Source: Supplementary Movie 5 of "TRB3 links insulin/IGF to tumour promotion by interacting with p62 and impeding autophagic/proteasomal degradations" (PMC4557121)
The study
The authors ask whether TRB3 has a part in how insulin and IGF-1 act on cancer cells, and test whether changing TRB3 levels alters autophagy, using cultured human cancer cells and mice.

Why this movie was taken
It is one of six live-cell movies comparing control cells and two TRB3-knockdown lines, with or without IGF-1. This one shows human HepG2 liver cancer cells expressing TRB3-shRNA1, treated with IGF-1 (100 nM) for 12 h before imaging. An adenovirus makes the cells express mRFP-GFP-LC3, a tandem reporter of the autophagy protein LC3. Spots both red and green (yellow when overlaid) are read as autophagosomes; red-only spots as autophagolysosomes. Single panel, red and green merged, taken on an UltraVIEW VoX 3D live-cell system. Images were taken every 5 s and played at 4 frames per second; 24 frames would be about 2 min if each is one time point. No clock or scale bar is visible in the frames supplied.

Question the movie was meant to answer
In these cells, how many LC3 spots are red only and how many are yellow, and do they move or change colour over time?

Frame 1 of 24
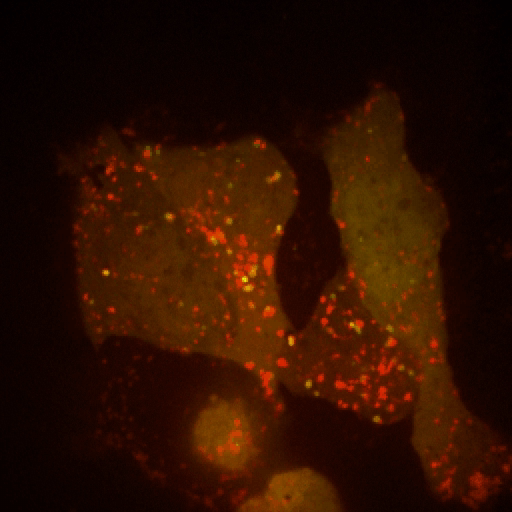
These HepG2 liver cancer cells carry LC3, the protein that is lipidated onto growing autophagosome membranes, tagged with both mRFP and GFP. An autophagosome encloses cytoplasm at near-neutral pH, so both tags shine. When it fuses with lysosomes, acid quenches GFP while the sturdier mRFP persists; in other cells, fusion with endosomes may do the same [PMC8732932]. IGF-1 normally restrains autophagosome formation through Akt and mTORC1. Here TRB3 is knocked down and the cells have had 12 h of IGF-1, so the movie probes whether autophagosomes still mature into degradative compartments.

At the start, most LC3 vesicles are already acidified: about 200 mRFP-only puncta outnumber some 50 to 90 double-positive ones, depending on how much GFP is required, in every well-labelled cell. The largest labelled area is very probably two cells pressed together along a sharp oblique border: a dimmer outer cell with its own oval nucleus, and a brighter inner cell, next to a small wedged one. The inner cell crowds its larger mRFP-only bodies beside its nucleus, where double-positive puncta touch them, by docking or simple crowding. Unlipidated LC3 probably gives the diffuse haze, whose strength likely follows viral expression. The haze is strongest and richest in GFP in what looks like the tall cell's oval nucleus, and in one dim cell it fills a rounded body that is probably a nucleus too; soluble LC3 is enriched in nuclei of other cell lines [PMC2843706].

This pattern fits autophagosomes reaching acidic compartments, but one frame cannot give flux, because mRFP-only vesicles also accumulate if their contents are cleared slowly.

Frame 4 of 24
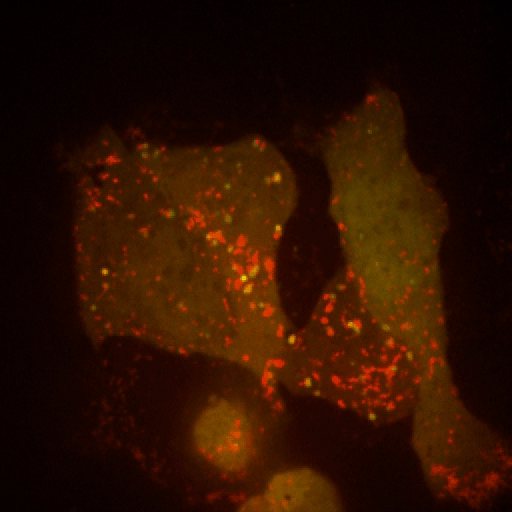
Over roughly 15 s, the cells keep rearranging their acidified LC3 vesicles while the brightest double-positive autophagosomes stay nearly in place. In the small dim cell wedged between the inner large cell and the tall one, separate mRFP-only bodies regroup into chains and a branching cluster. At its contact with the inner large cell's tip, an mRFP-only body comes to lie against an existing clump, extending it like an arm. Such fast regrouping fits lysosomes and autolysosomes being carried along microtubules by dynein and kinesin, though microtubules are not labelled. The chains could be lined-up vesicles or short tubules; this resolution cannot tell, and contact does not prove fusion.

The brightest double-positive puncta, in the inner cell's central cluster and at the cell junction, keep their GFP, so they have not visibly acidified. They may be tethered, or simply not engaged with motors; dimmer double-positive puncta are less steady. No clear conversion to mRFP-only appears, and mRFP-only vesicles still dominate: this interval shows traffic, not maturation.

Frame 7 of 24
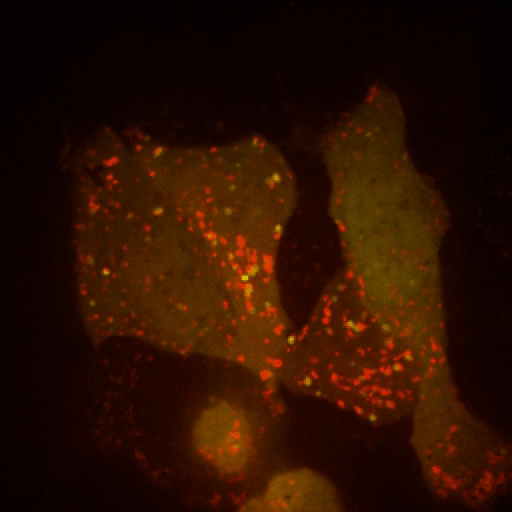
The cells keep moving their acidified LC3 vesicles, and this interval shows that many of the earlier contacts were temporary. At the cell junction, the arm-like mRFP-only clump separates into distinct bodies within about 5 to 10 s. In the small wedged cell, the branching cluster loosens into short rows and single puncta, and a compact group in the inner large cell, beside its border with the outer one, spreads into a line. This favours crowded, separate autolysosomes over one fused or tubular compartment, and the linear arrangements fit transport along microtubules, probably by opposing motors.

The brightest double-positive autophagosomes, in the inner cell's central cluster and at the junction, hold position and keep GFP. Just below the central one, double-positive and mRFP-only bodies line up end to end, which could be docking, but neither visibly changes its signal. A few double-positive puncta near the inner cell's upper edge do shift, so not all are tethered. Acidified vesicles still dominate, with no traceable GFP loss, although 15 s may be too short to catch maturation.

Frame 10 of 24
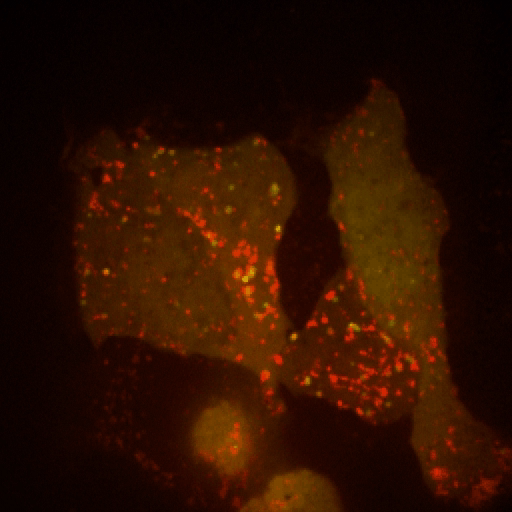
The cells now move neutral autophagosomes as well as acidified LC3 vesicles. Along the inner large cell's free edge, near its top, a bright double-positive autophagosome slides deeper into the cell by about three of its own widths within 10 s, then starts back. Both tags dim together while it moves, so this is probably motion or focus and not acidification; the mRFP-only bodies beside it become distinct below. A smaller double-positive punctum leaves its place above the central cluster, perhaps to join it. Inside the same cell, scattered mRFP-only vesicles draw into an oblique row along the border with the outer cell, leading to the central cluster, and a clump at the free edge spreads along the membrane. In the wedged cell, a short chain gathers into a compact body within about 10 s. These two-way changes suggest motor-driven traffic, probably on microtubules, rather than net collection at one site.

The central autophagosomes still hold GFP. The one at the junction looks greener, then more orange, but this swing could come from motion between channel exposures. Another in the outer cell, near the shared border, fades in both tags; acidification should spare mRFP, so it more probably left the focal plane. Acidified vesicles still dominate, and no maturation event is secure.

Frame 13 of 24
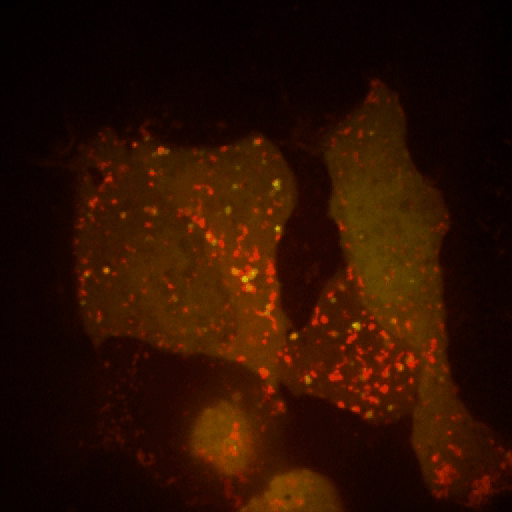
The inner large cell draws acidified LC3 vesicles into a narrow strand along its free edge, below the central cluster. Within about 10 s, separate mRFP-only bodies there become an almost continuous line with a thin tail, then a fork. This could be vesicles queued on a microtubule or an autolysosome stretched by motors; the continuity makes a short tubule more plausible than in earlier groupings, but does not prove one. A double-positive punctum beside the strand joins it at the fork, where the signal looks orange. Its GFP is nearly as strong as before and only mRFP has been added, so this is docking or overlap and not acidification; a fainter double-positive body lies at the base of the side arm.

The central autophagosomes keep GFP while the mRFP-only group above them loosens, and the wedged cell's brightest double-positive body becomes more compact. Near that cell's border with its tall neighbour, an elongated double-positive body loses about half its GFP over 15 s, leaving mRFP-only bodies in its place. Gradual GFP loss with mRFP kept is what acidification should look like, but nearby vesicles are moving, so replacement remains possible. mRFP-only vesicles still dominate.

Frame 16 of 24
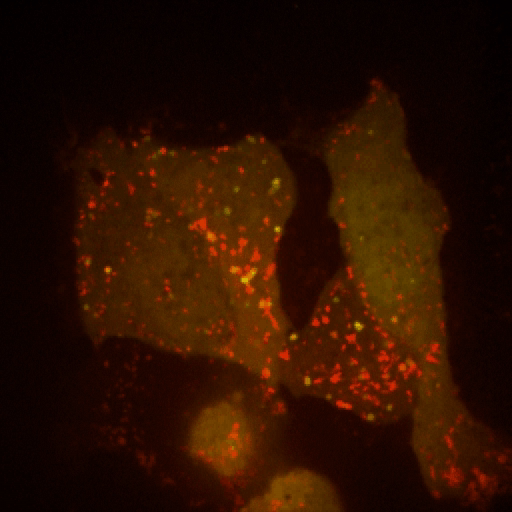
The inner large cell moves a near-neutral autophagosome out of its central cluster. The lowest double-positive member, in place since the start, disappears from its post, and within the same 5 s a punctum with similar GFP appears about three vesicle widths away, toward the free-edge strand. Quenching there and a new arrival here would have to coincide, so transport along a track, probably a microtubule, is likelier. The fork is lost within about 5 s, but the double-positive punctum there stays with its GFP, and the newcomer lines up with it in a beaded row running to the mRFP-only tail. About 5 s later both sit side by side, capping a smooth tail. The earlier fork was therefore overlap or docking without acidification. The beading also favours vesicles sharing a track over one stable tubule, though a tubule could still be the tail itself.

Elsewhere the cells keep gathering acidified vesicles: mRFP-only bodies at the outer end of the oblique row compact into a wedge beside a double-positive one, and others form a short rod at the wedged cell's lower edge. The brightest central and wedged-cell autophagosomes stay put and keep GFP, so near-neutral autophagosomes can sit among acidic vesicles for over a minute without visibly maturing. mRFP-only vesicles still dominate.

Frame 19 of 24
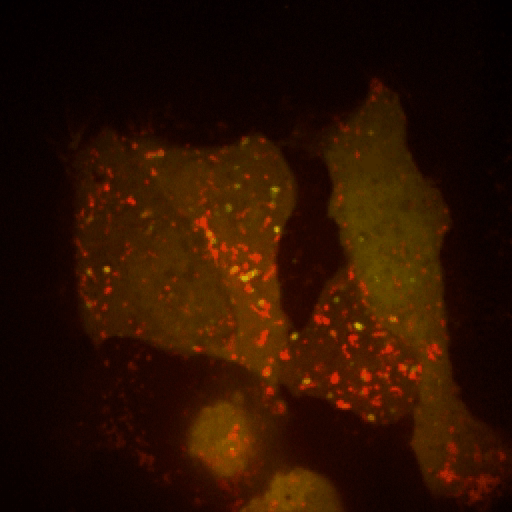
The inner large cell now shows its best candidate so far for an autophagosome losing GFP. Of the two double-positive puncta capping the free-edge tail, the one nearer the cell edge dims, then loses its GFP within 5 s, while mRFP at that spot stays as strong. That fits acidification after docking with the mRFP-only tail. The punctum could instead have slipped out of focus or against its neighbour while mRFP-only material took its place; the remaining cap does not brighten. The tail meanwhile thickens and shortens into a clump, then opens into a hook under that cap. A stable tubule should not reshape this way; retraction of a flexible one, or regrouping of vesicles by opposing motors, both remain possible.

At the outer end of the oblique row, mRFP-only bodies draw in below the wedge within about 5 s, enclosing a double-positive autophagosome that keeps GFP through the next 10 s, so contact alone is evidently not enough over this time. In the wedged cell, scattered small mRFP-only bodies give way to fewer, larger rounded ones, through clustering or perhaps fusion between autolysosomes. The double-positive punctum at its lower edge turns more orange as mRFP-only material abuts it, but its GFP does not fall, so this is overlap or docking. mRFP-only vesicles still dominate.

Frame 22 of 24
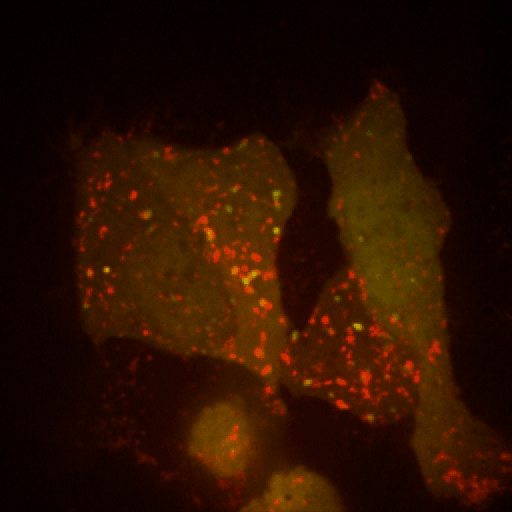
The wedged cell now pulls its acidified LC3 vesicles back into rows. The larger rounded mRFP-only bodies give way within about 10 s to a vertical chain beneath its brightest autophagosome and a rod at its lower edge, which then resolves into beads. This favours clustering, with motors probably drawing vesicles along microtubules. The number of separate mRFP bodies does not climb back, however, so fusion between some autolysosomes is not excluded. The lower-edge double-positive punctum is yellow again despite its mRFP-only neighbours, and its GFP has stayed steady throughout, so its orange turn was probably overlap.

In the inner large cell, the mRFP-only clump below the free-edge cap stretches toward it, then separates within 5 s into small beads and a rounded body. A briefly extended tubule that broke is possible, but regrouped vesicles would look alike. The autophagosome enclosed in the oblique row looks more orange at the end, but its GFP does not fall, which points to overlap with mRFP-only material and not early quenching. The central autophagosomes keep GFP, and mRFP-only vesicles still dominate.

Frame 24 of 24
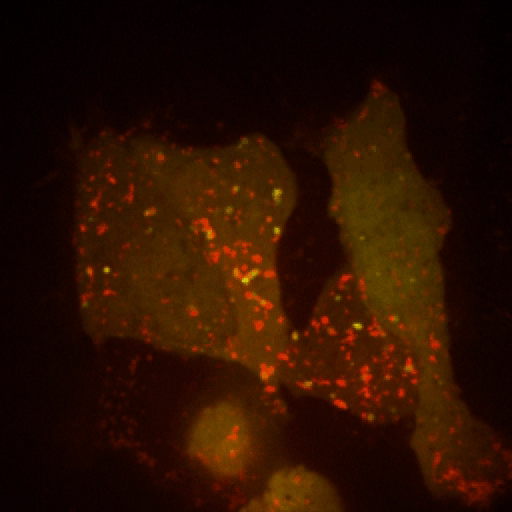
The cells end the movie still reshuffling acidified LC3 vesicles, without a secure maturation event. In the inner large cell, mRFP-only bodies above and below the free-edge double-positive cap close within 5 s into an oblique rod running through it, while others gather into a larger clump at the cell's lower tip. The rod formed too late to tell lasting docking from another passing alignment. The autophagosome enclosed in the oblique row is yellower again, as overlap would predict. The junction one looks orange, but its GFP does not fall in this interval. The central pair keeps GFP.

Over about 2 min, acidic vesicles dominate and move, probably on microtubules, whereas the brightest autophagosomes mostly stay put. Maturation evidently ran before imaging, so these TRB3-depleted cells can deliver LC3 to acidic compartments despite IGF-1. The companion movies fit a role for TRB3: control cells, with or without IGF-1, show mostly double-positive puncta, while the knockdown cells look alike with or without IGF-1. These are single fields, and the controls' haze is also richer in GFP, so labelling or exposure may differ. Degradation assays are still needed, since slow clearance could also leave many mRFP-only vesicles.

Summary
HepG2 cells wrap cytoplasm in LC3-coated autophagosomes, which become acidic on fusing with lysosomes; acid quenches GFP but spares mRFP. In these TRB3-depleted, IGF-1-treated cells, acidified vesicles already outnumber double-positive autophagosomes at 0 s, so much maturation probably preceded imaging. By 30 s, acidified vesicles have regrouped into rows and short chains in the inner large cell and the wedged cell. Around 60 s, a strand with a fork forms along the inner cell's free edge. By 70 s, a double-positive autophagosome has apparently left the central cluster and travelled to that strand, GFP intact. At about 85 s, one of the two double-positive puncta on the strand loses GFP while mRFP there persists, the best candidate for acidification. By 90 s, a mixed row encloses another autophagosome, which keeps GFP, and larger mRFP-only bodies in the wedged cell reopen into chains by about 105 s. Motors probably carry the vesicles along microtubules. The brightest autophagosomes mostly stay in place and keep GFP to the end, about 115 s. Acidic vesicles remain predominant, with no secure fusion or acidification event.

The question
The movie answers this partly. In sampled frames, about 180 to 260 mRFP-only puncta and 40 to 100 double-positive ones are present, depending on the cut-off, and mRFP-only ones predominate from first frame to last. Crowding, overlap and a single visible plane prevent exact counts. Both kinds move. After 15 s, about 73% of mRFP-only sites and 74% of dimmer double-positive sites are still occupied, against 95% of the brightest double-positive ones. Most bright ones keep their colour, and several orange turns are overlap, because GFP does not fall. Two puncta lose GFP while mRFP stays: an elongated one in the wedged cell, around 45 to 65 s, and the strand one at 85 s; movement or replacement could explain either. In the companion movies, only about 4% of mRFP puncta in IGF-1-treated control cells have little GFP, against 85% here and 82% in the same knockdown without IGF-1. This fits TRB3 loss favouring acidified vesicles whether or not IGF-1 is present, but these are single fields, labelling may differ, and flux needs degradation assays.

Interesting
First, the brightest autophagosomes hardly move, even with acidic neighbours, whereas dimmer double-positive ones are as mobile as acidified vesicles. In HEK293T cells, acidic LC3 vesicles travelled farther than neutral ones [PMC8732932], but here brightness predicts mobility better than acidity. The bright ones could be tethered, lack active motors or be LC3 aggregates. I am fairly confident of the contrast, not its cause. Tracking with microtubule, LAMP1 and syntaxin-17 markers, plus nocodazole, would test it.

Second, the tall cell's haze is strongest and richest in GFP in an oval zone with few bright puncta. This is probably its nucleus: soluble LC3 concentrates in nuclei [PMC2843706], and autophagosomes are cytoplasmic. It therefore says little about how much LC3 that cell uses in autophagy. The wedged cell's weak haze and many vesicles could reflect such use, or just low expression. A DNA stain, lipidation-deficient LC3 and expression-matched cells would help.

Third, mRFP-only strands form, fork and bead within seconds. They could be queued vesicles or tubules re-forming lysosomes. Queuing seems likelier, with moderate confidence, since a double-positive autophagosome appears to join the line. Faster super-resolution imaging with LAMP1 and clathrin or KIF5B depletion could distinguish them.

